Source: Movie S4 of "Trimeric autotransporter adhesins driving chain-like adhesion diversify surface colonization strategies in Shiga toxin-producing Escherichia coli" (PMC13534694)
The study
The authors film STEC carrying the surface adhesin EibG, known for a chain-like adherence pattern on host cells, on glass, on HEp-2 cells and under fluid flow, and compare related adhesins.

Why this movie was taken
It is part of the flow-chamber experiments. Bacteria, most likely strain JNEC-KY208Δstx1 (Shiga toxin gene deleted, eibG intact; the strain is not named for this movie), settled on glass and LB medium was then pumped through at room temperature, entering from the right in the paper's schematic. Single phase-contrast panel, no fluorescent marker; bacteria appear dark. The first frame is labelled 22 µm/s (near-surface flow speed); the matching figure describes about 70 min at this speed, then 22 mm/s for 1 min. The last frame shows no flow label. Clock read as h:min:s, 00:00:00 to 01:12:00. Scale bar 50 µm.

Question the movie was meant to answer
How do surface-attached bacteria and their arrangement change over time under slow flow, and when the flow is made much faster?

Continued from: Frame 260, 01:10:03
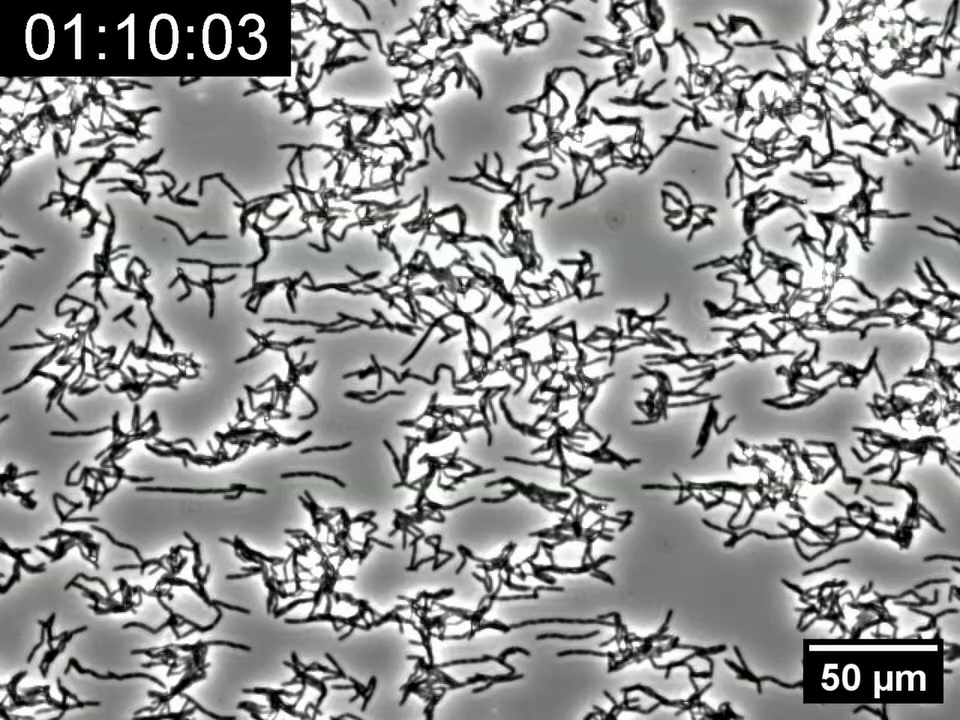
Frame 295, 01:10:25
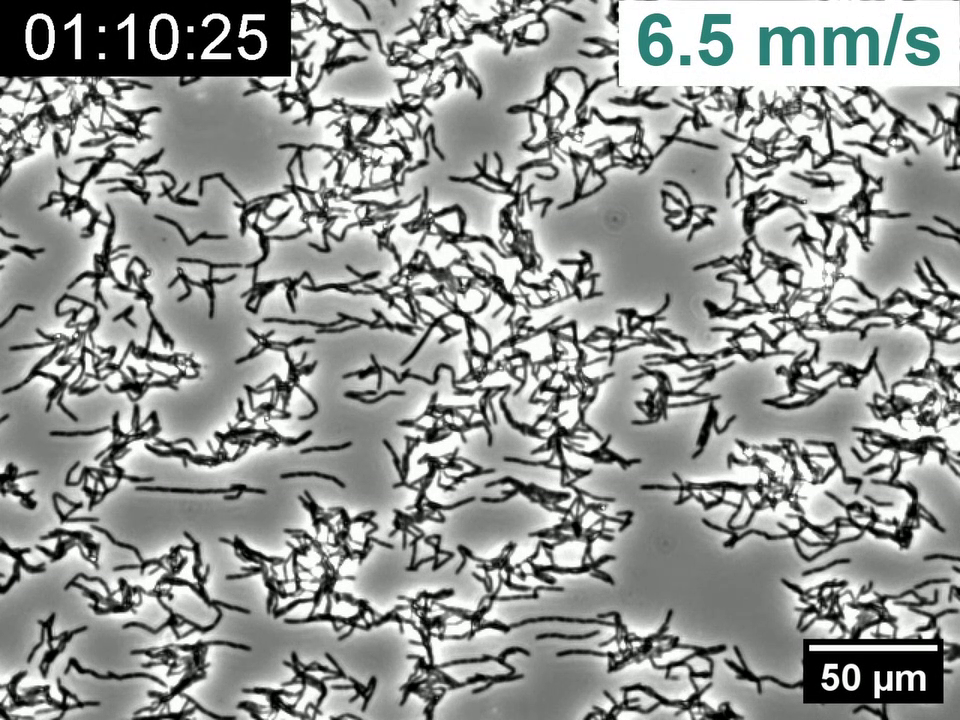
The attached network does not move at all as the printed speed rises: the label reads 6.5 mm/s by 01:10:21, about 300 times the earlier flow, yet at 01:10:25 the chains, branch points, rounded loop and free downstream ends keep their places, and I see no joint fold and no attached cell leave.

Two readings fit. If that speed already acted at cell height, drag on each rod would rise from under a piconewton to roughly a hundred (a rough estimate), and many adhesin fibres sharing the load, perhaps EibG, would have to hold it without visible give. Complete stillness, even in thin free arms lying across the flow, fits better with the faster flow not yet having reached the cells. The label alone cannot settle this, so it is not yet evidence of resistance.

Faint short streaks over open glass at 01:10:11 and 01:10:18 are gone by 01:10:25, fitting bacteria drifting by uncaptured. The flow increase also includes this intermediate step, not just the direct thousandfold jump I anticipated.

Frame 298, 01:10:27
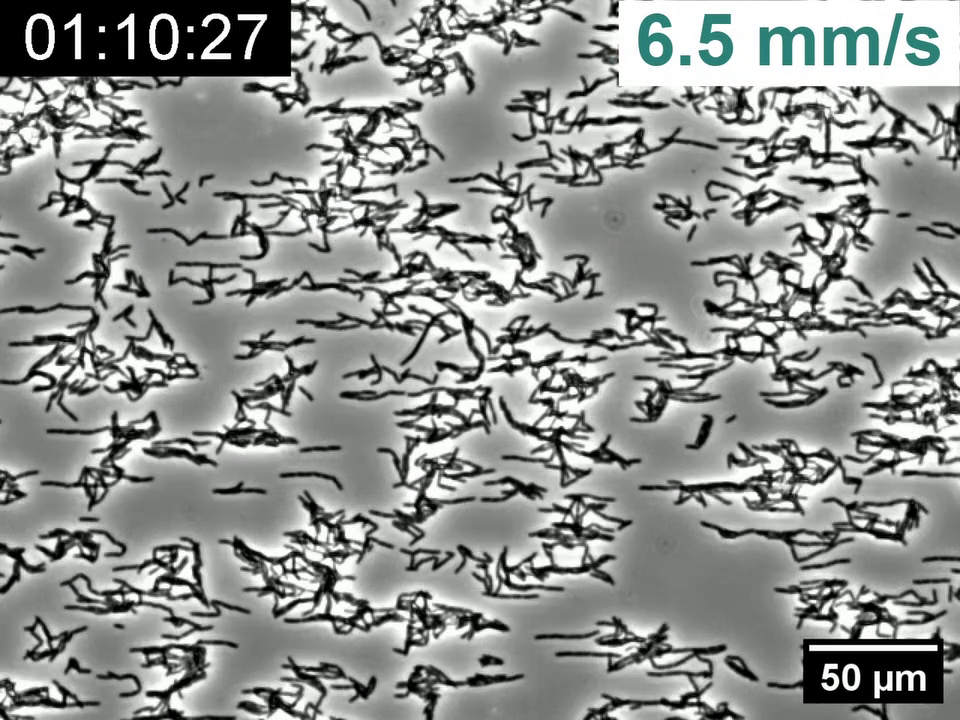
The attached network now gives way to drag. At 01:10:26 it sags: roughly a seventh of the cell area shifts by more than half a micrometre, nearly all of it downstream. By 01:10:27 cross-flow arms and many free chain ends have swung downstream, flattening groups into bundles along the flow, and cell axes that growth had scattered are now more flow-aligned than at the start of the movie. The rounded loop collapses, and the arm left of the central network folds over. Growth cannot act this fast. Joints probably pivot or break, while cells still bound to the glass act as anchors.

Some cells are also lost. The long flow-aligned chain at left keeps only its upstream 20 µm of about 50, the stretch covering the ground its founder cells held at 00:00:00, so the anchors are probably the original contacts and the downstream growth hung from them. Near the bottom, the growth-made contact has reopened, so it was weak. Many bright spots disappear as raised cells are pressed down or swept off. Yet most clusters stay in place, so many holds on the glass outlast the weaker joints.

Unconnected groups respond together, five to six seconds after the label changed, which suggests that full flow arrived late, though delayed bond failure could contribute.

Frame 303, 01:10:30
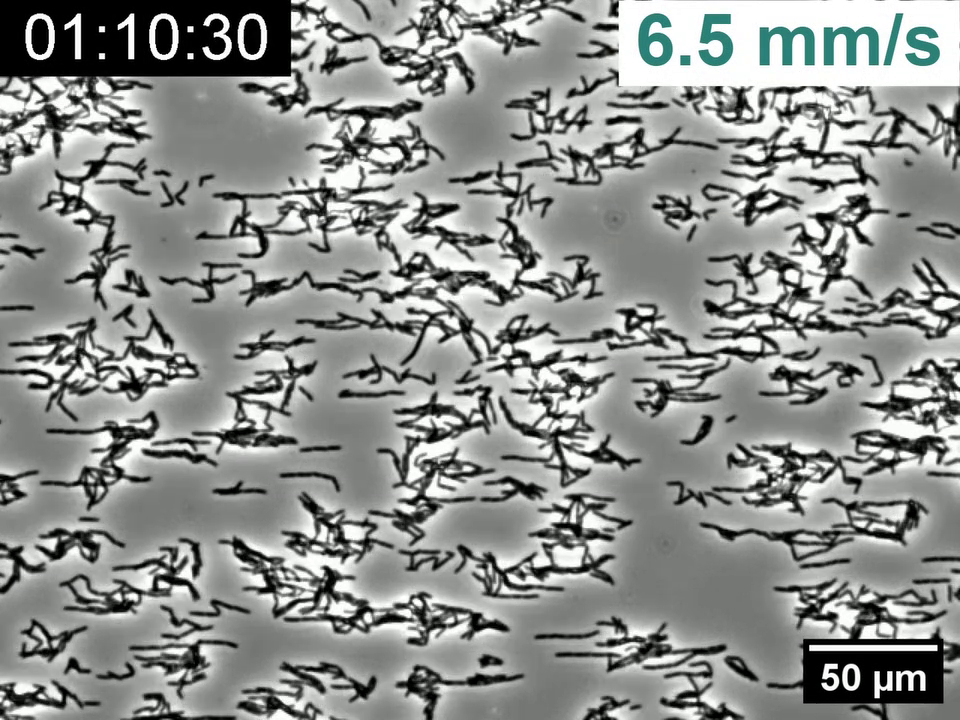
The attached network fails in a second burst rather than yielding continuously. From 01:10:27 to 01:10:29 most groups creep only slightly, though the long downstream tail of a cluster right of centre is already gone by 01:10:28. By 01:10:30 separate clusters then give way together. The curved cross-flow chain in the central network loses its lower stretch, the open mesh at lower left comes apart into smaller, flow-aligned pieces, and links in the upright network at right open.

Because unconnected groups yield within about a second, a surge in drag probably triggered them; independently ageing bonds should fail at scattered times. The pump may deliver flow in pulses or steps, which the printed label would not show.

Lone rods lying along the flow barely move, as do many cluster anchors. Long spans are probably weaker because drag on many cells converges on a few joints, whereas a flat, aligned rod presents little area. Many holds on the glass, perhaps involving EibG, therefore still outlast cell–cell contacts.

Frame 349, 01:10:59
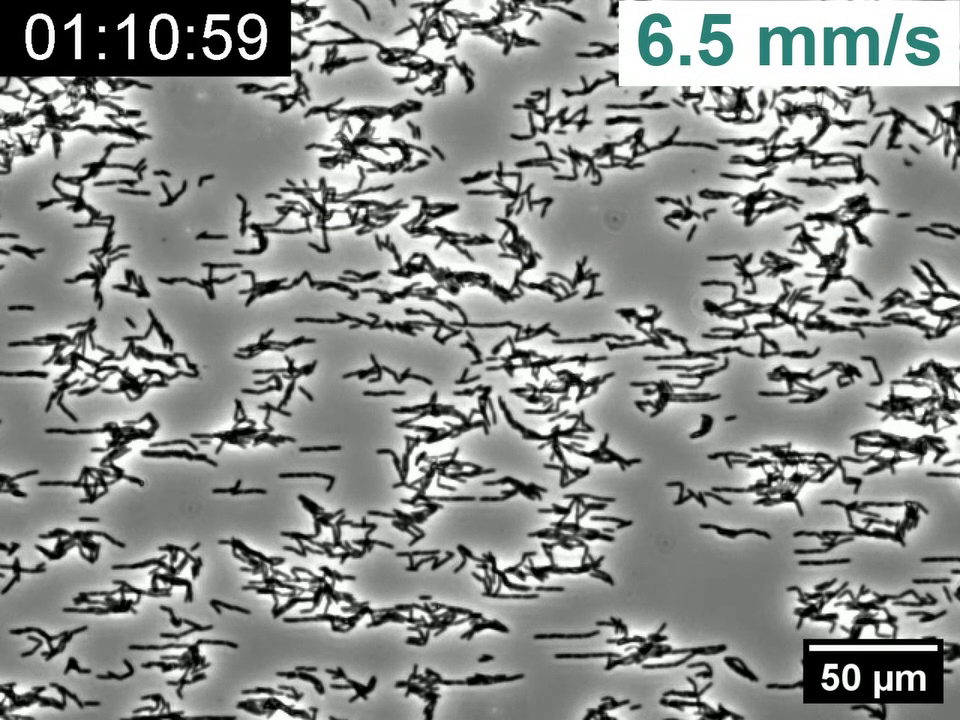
The attached population now loses cells piecemeal under sustained drag instead of in a shared burst. By 01:10:35 a flow-aligned chain at lower right has lost its middle stretch, leaving its downstream piece on the glass. By 01:10:39 a rod pair left of the central network has shed its downstream half.

The clearest failure shows how a span is lost. The thick cross-flow arm in the central network holds through both bursts until 01:10:45. At 01:10:46 its upper contact has let go and it trails downstream as a long, curved chain still hinged at its lower end, much longer than the arm had looked, so it was probably a folded bundle. By 01:10:47 it is gone. One contact fails, the freed chain catches more drag, and the last anchor gives way within about a second.

Scattered failures under an unchanged label fit contacts that give way one by one as load shortens bond lifetimes, so bond ageing seems to matter as well as surges. Small flow pulses could still contribute. Most clusters and many lone aligned rods keep their places. Loss has probably slowed because the weakest spans went first, leaving better-anchored groups. Specific roles for EibG remain untested here.

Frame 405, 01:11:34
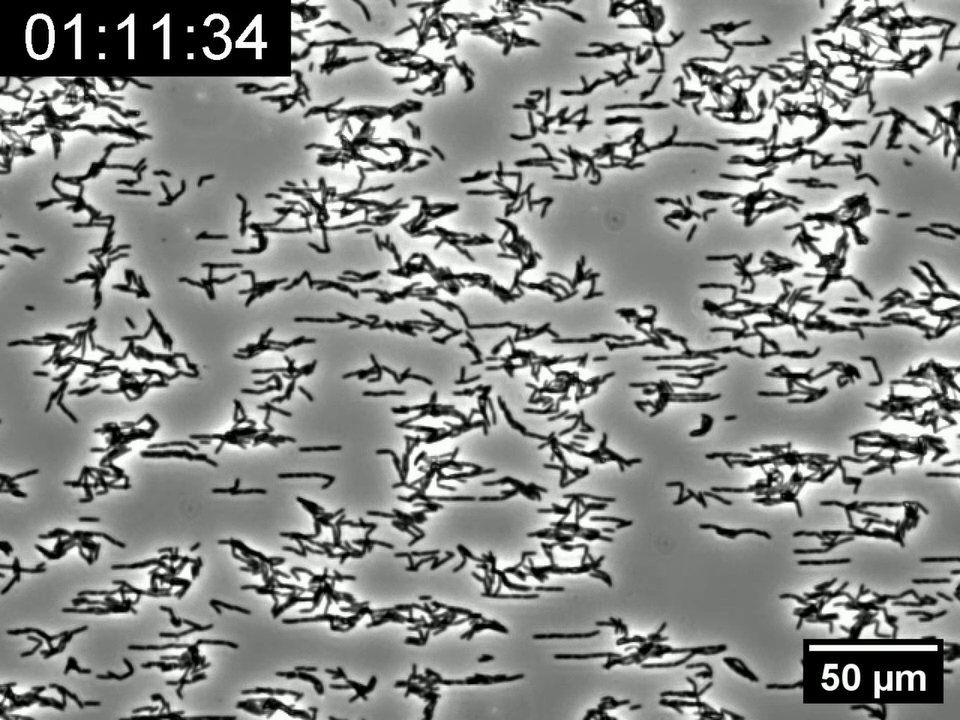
Most of the attached population now holds under sustained drag, and the remaining loss is sparse. Near the downstream edge of the field, a few flow-aligned rods that trailed from clusters or lay nearly alone disappear, while the cell groups beside them stay. Lying along the flow therefore lowers the risk of removal but does not prevent it, probably because a trailing rod may hang on one polar contact.

At upper right, a linked frame of aligned rods comes apart in steps. Its top rod is gone by 01:11:13. At 01:11:19 the lower arm has let go at its corner and lies against the rod above it, and by 01:11:20 it too has been swept away. This again fits a cell–cell joint yielding first, with the freed arm lost soon after, under steady load rather than a shared surge.

The flow label is gone from 01:11:29, yet through 01:11:34 bent arms keep their downstream set and show no recoil. Either drag is still acting or the folds are lasting; the frames so far cannot tell. The dense group formerly behind the label is still attached, consistent with many shared contacts resisting drag.

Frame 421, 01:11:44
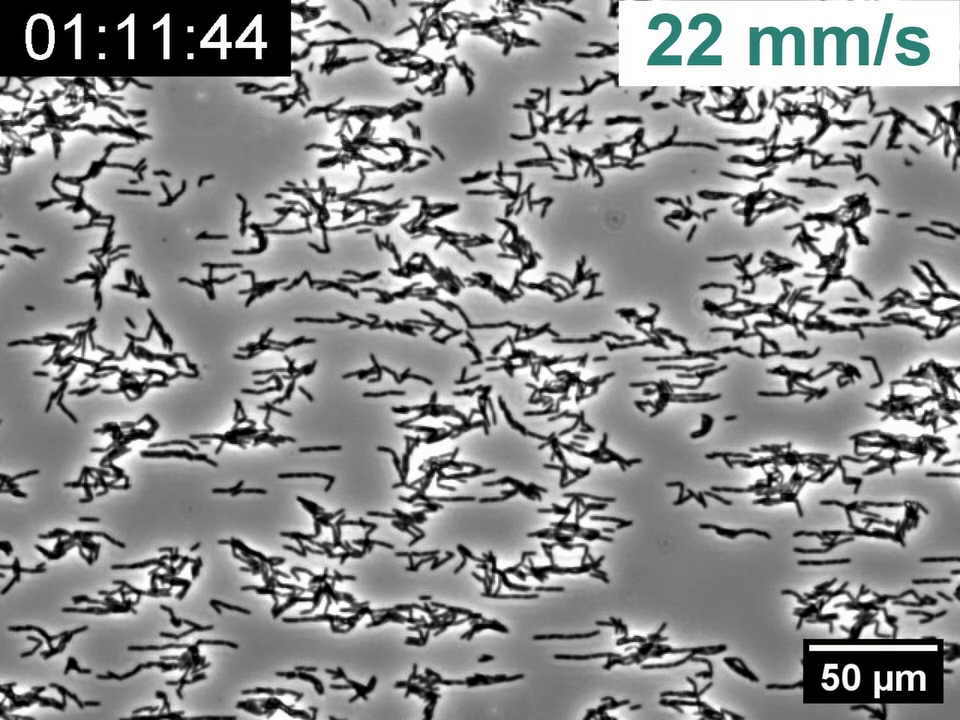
The attached network springs partly back upstream, so drag has probably eased. Until about 01:11:37 bent arms keep their downstream set. Over the next six or seven seconds free arms, bent chains and loosely linked rods swing away from the flow axis; nearly everything that moves goes upstream, mostly by a micrometre or so, while anchors and lone flat rods stay put. The clearest case is a U-bent chain at lower left that gradually opens out.

This recoil means part of the downstream folding was elastic. Bent rods and strained cell–cell joints probably stored energy while drag held them over; weak backflow as the pump stopped could add to it. The return is incomplete, so other folds look lasting, as expected where joints broke or slipped.

One loss stands out: near the upper edge, a flow-aligned chain about 20 µm long loses most of its length by 01:11:38, keeping its upstream end.

The label reads 22 mm/s from 01:11:41, yet cells are still relaxing at 01:11:44, so the faster flow has probably not reached them. The quiet of these seconds is therefore not resistance to it.

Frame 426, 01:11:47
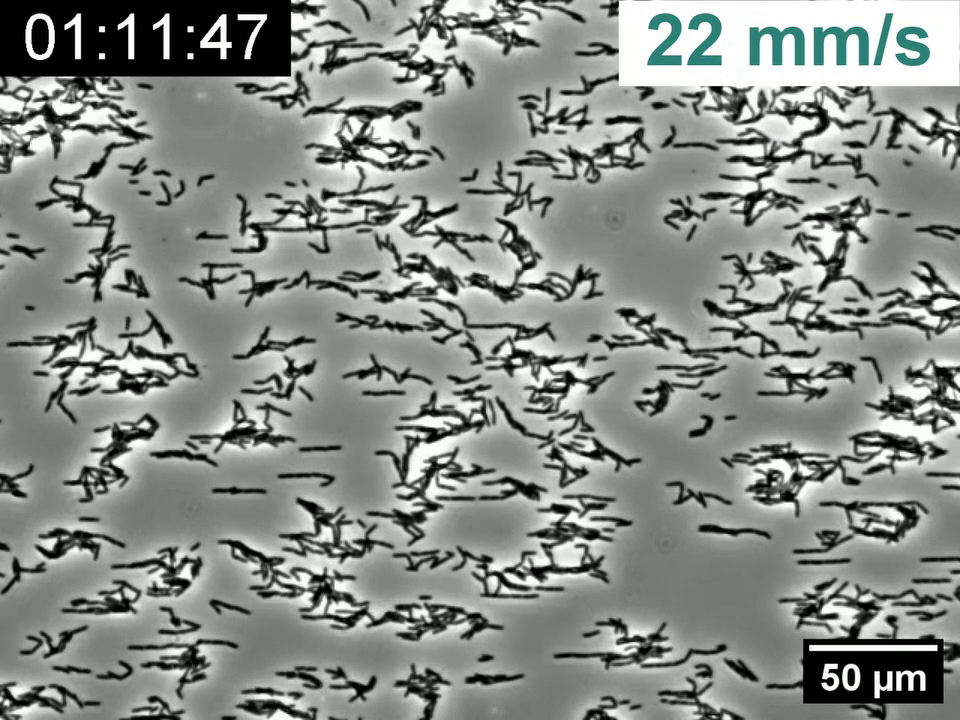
The faster flow has now probably reached the attached network, because unconnected groups yield together by 01:11:45. That is about four seconds after the 22 mm/s label appeared, a lag like that at 6.5 mm/s. Arms that had sprung back are thrown downstream again, and cell axes become more flow-aligned than at any earlier time; the U-bent chain at lower left closes once more. The same arms opening and closing as drag eases and returns fits hinge-like joints and bendable rods on fixed anchors.

Most losses are tips and weakly tied members. A flow-aligned chain left of centre loses roughly 15 µm from its downstream end by 01:11:46, again fitting upstream anchoring. At upper right, a linked chain opens at a joint, and the peaked cluster's cells shift while it stays put. By 01:11:47 most of a raft of parallel rods beside a compact clump is gone, a second or two later than the first failures, so some contacts probably bore the load briefly before failing.

Most cluster anchors and several lone aligned rods still hold, so this burst trims the network more than it clears it.

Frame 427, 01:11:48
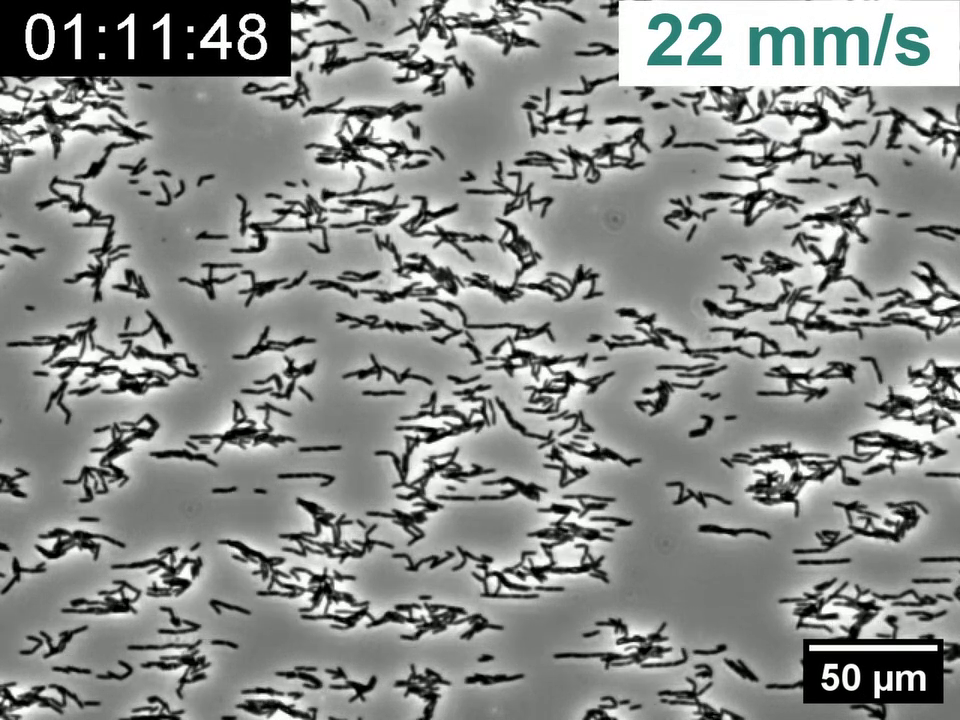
Sustained drag is still removing cells one contact at a time, now from within chains as well as from their tips. Between 01:11:47 and 01:11:48 a lone flow-aligned chain left of centre, about 20 µm long and the remnant of the long chain followed through slow flow, loses its middle 6–7 µm while both end pieces stay exactly in place. The downstream piece must therefore hold the glass itself. At 00:00:00 two separate founder groups lay almost exactly where the two pieces now remain, and the lost middle spans the gap that growth later filled. Founders that settled on the glass probably made strong holds, while their offspring bridging the gap relied mainly on neighbours. That qualifies my emphasis on upstream anchoring: a chain can have several anchors.

Near the bottom, another aligned chain similarly opens a gap of about one or two rods. At right, the small mesh of aligned rods loses part of its frame, and a branched group near it opens at a joint. These are scattered, small losses, so the burst is probably giving way to piecemeal failure, as after the 6.5 mm/s step. Most clusters hold, which fits many shared contacts; EibG's contribution remains untested here.

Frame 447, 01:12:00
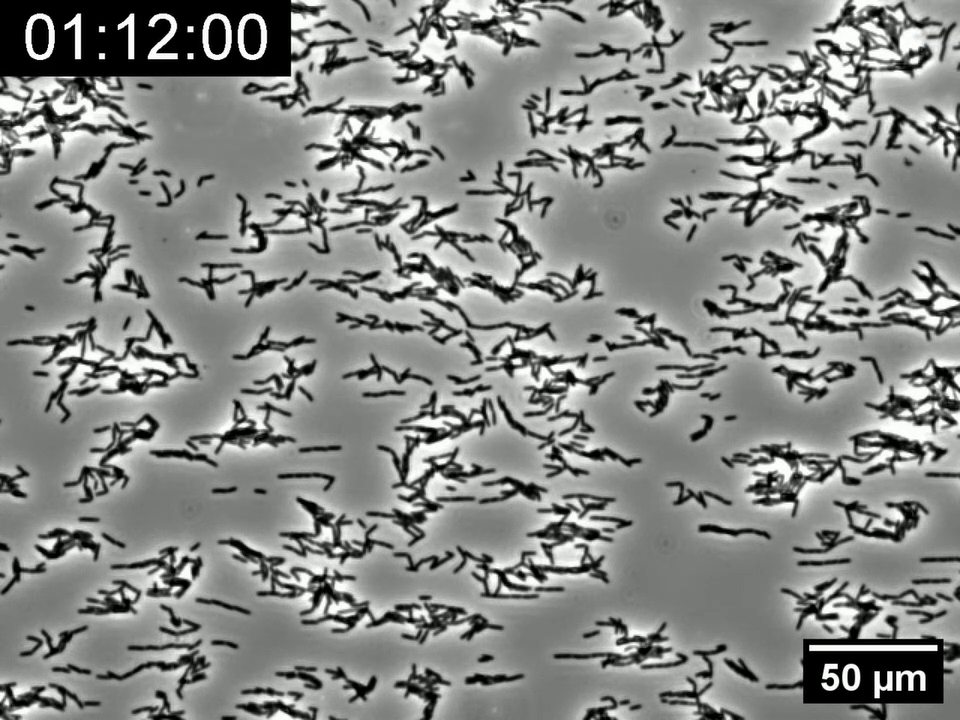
The attached network loses a little more to drag, then springs partly back, with most clusters and many lone aligned rods still on the glass. By 01:11:50 a cluster at lower left has shed much of its downstream tail, and a V-shaped pair beside it has straightened along the flow, as if one contact let go while the other held.

From about 01:11:51 free arms and bent chains swing back upstream across many unconnected groups, and cell axes drift away from the flow direction until 01:12:00. The U-bent chain at lower left opens again, reaching its upstream neighbour. Drag has therefore probably eased, a little before the 22 mm/s label goes by 01:11:54. As after the 6.5 mm/s step, this suggests elastic bending of rods and joints, though slight backflow could contribute. Recoil is incomplete, so folds made by broken or slipped joints persist. The dense group behind the label remains attached, as expected for cells sharing many contacts.

Overall, slow flow lets residents grow into linked networks; faster flow folds and trims them, mostly at joints, long spans and tips. EibG may support this hold, but testing that needs an adhesin-deficient strain. Judged by the cells, the strongest drag lasted only about six seconds, so longer resistance is unknown.

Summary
STEC cells grip glass and one another, probably partly through EibG, a trimeric adhesin whose fibres project from the outer membrane. Phase contrast shows only the cell bodies. At 00:00:00 the bacteria form lone rods, zigzag chains and small clumps. Under 22 µm/s flow they grow in place, and by 00:46:20 elongating residents have closed many gaps. Flow-aligned rods and chains lengthen mainly downstream, with a doubling time of about 45–60 minutes. Occasional joints yield abruptly (00:31:20, 00:54:40, 01:00:40) while their groups stay on the glass. By 01:10:03 the bacteria form a broad, branched network, less flow-aligned than at the start.

After the 6.5 mm/s label appears, the network stays still for about five seconds. Drag then folds it downstream from 01:10:26, with bursts at 01:10:27 and 01:10:30 that remove spans and tips. Loss continues piecemeal to 01:10:59 and beyond. From about 01:11:38 bent arms spring partly back. The 22 mm/s step realigns them and trims more cells from 01:11:45, and from 01:11:51 they recoil again. At 01:12:00 most cluster anchors and many lone aligned rods remain.

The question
The movie answers this partly. Slow flow lets attached bacteria grow from scattered groups into linked networks without broad detachment (00:00:00, 00:46:20, 01:10:03). Much faster flow aligns, opens and thins these networks within seconds but does not clear them (01:10:27, 01:10:30, 01:10:59, 01:11:45, 01:12:00). Long cross-flow spans, free tips and some cell–cell joints fail most readily, while many holds on glass persist. Part of the downstream alignment is reversible when drag eases. The intermediate 6.5 mm/s step causes much of the rearrangement, so the effect of 22 mm/s alone is unclear. Top speed is labelled for about 12 seconds, and cells respond to it for only about six. Without an adhesin-deficient strain, the movie cannot show how much EibG contributes.

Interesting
1. Anchors may date from the founders. Aligned chains lengthen downstream from fixed upstream ends, and one long chain, broken by fast flow, survives as two pieces lying where two founder groups lay at 00:00:00 (01:11:48). I am confident of the positions in this one chain, but less sure it is general. Adhesion near poles could contribute: in engineered *E. coli*, EibG surrounds the cell but is enriched at the poles where chained cells meet (PMC12511318). Label EibG, track lineage and pole age, and reverse the flow.

2. Chains fold or bridges break suddenly under constant slow flow (00:54:40, 01:00:40). Growth may load joints until they slip, or division may release daughters. I am confident of the events and moderately unsure of the cause. Image membranes and septa at high magnification, and halt growth under the same flow.

3. Separate groups yield together seconds after speed labels change (01:10:26–01:10:30, 01:11:45), losses then scatter, and arms recoil upstream together (01:11:38, 01:11:51). Actual drag probably lags or differs from the printed label, first breaking weak contacts and bending elastic rods and joints. Confidence in the recoil is high; elasticity rather than backflow is likely but unproven. Track beads to measure actual flow, and compare recoil and survival with and without *eibG*.

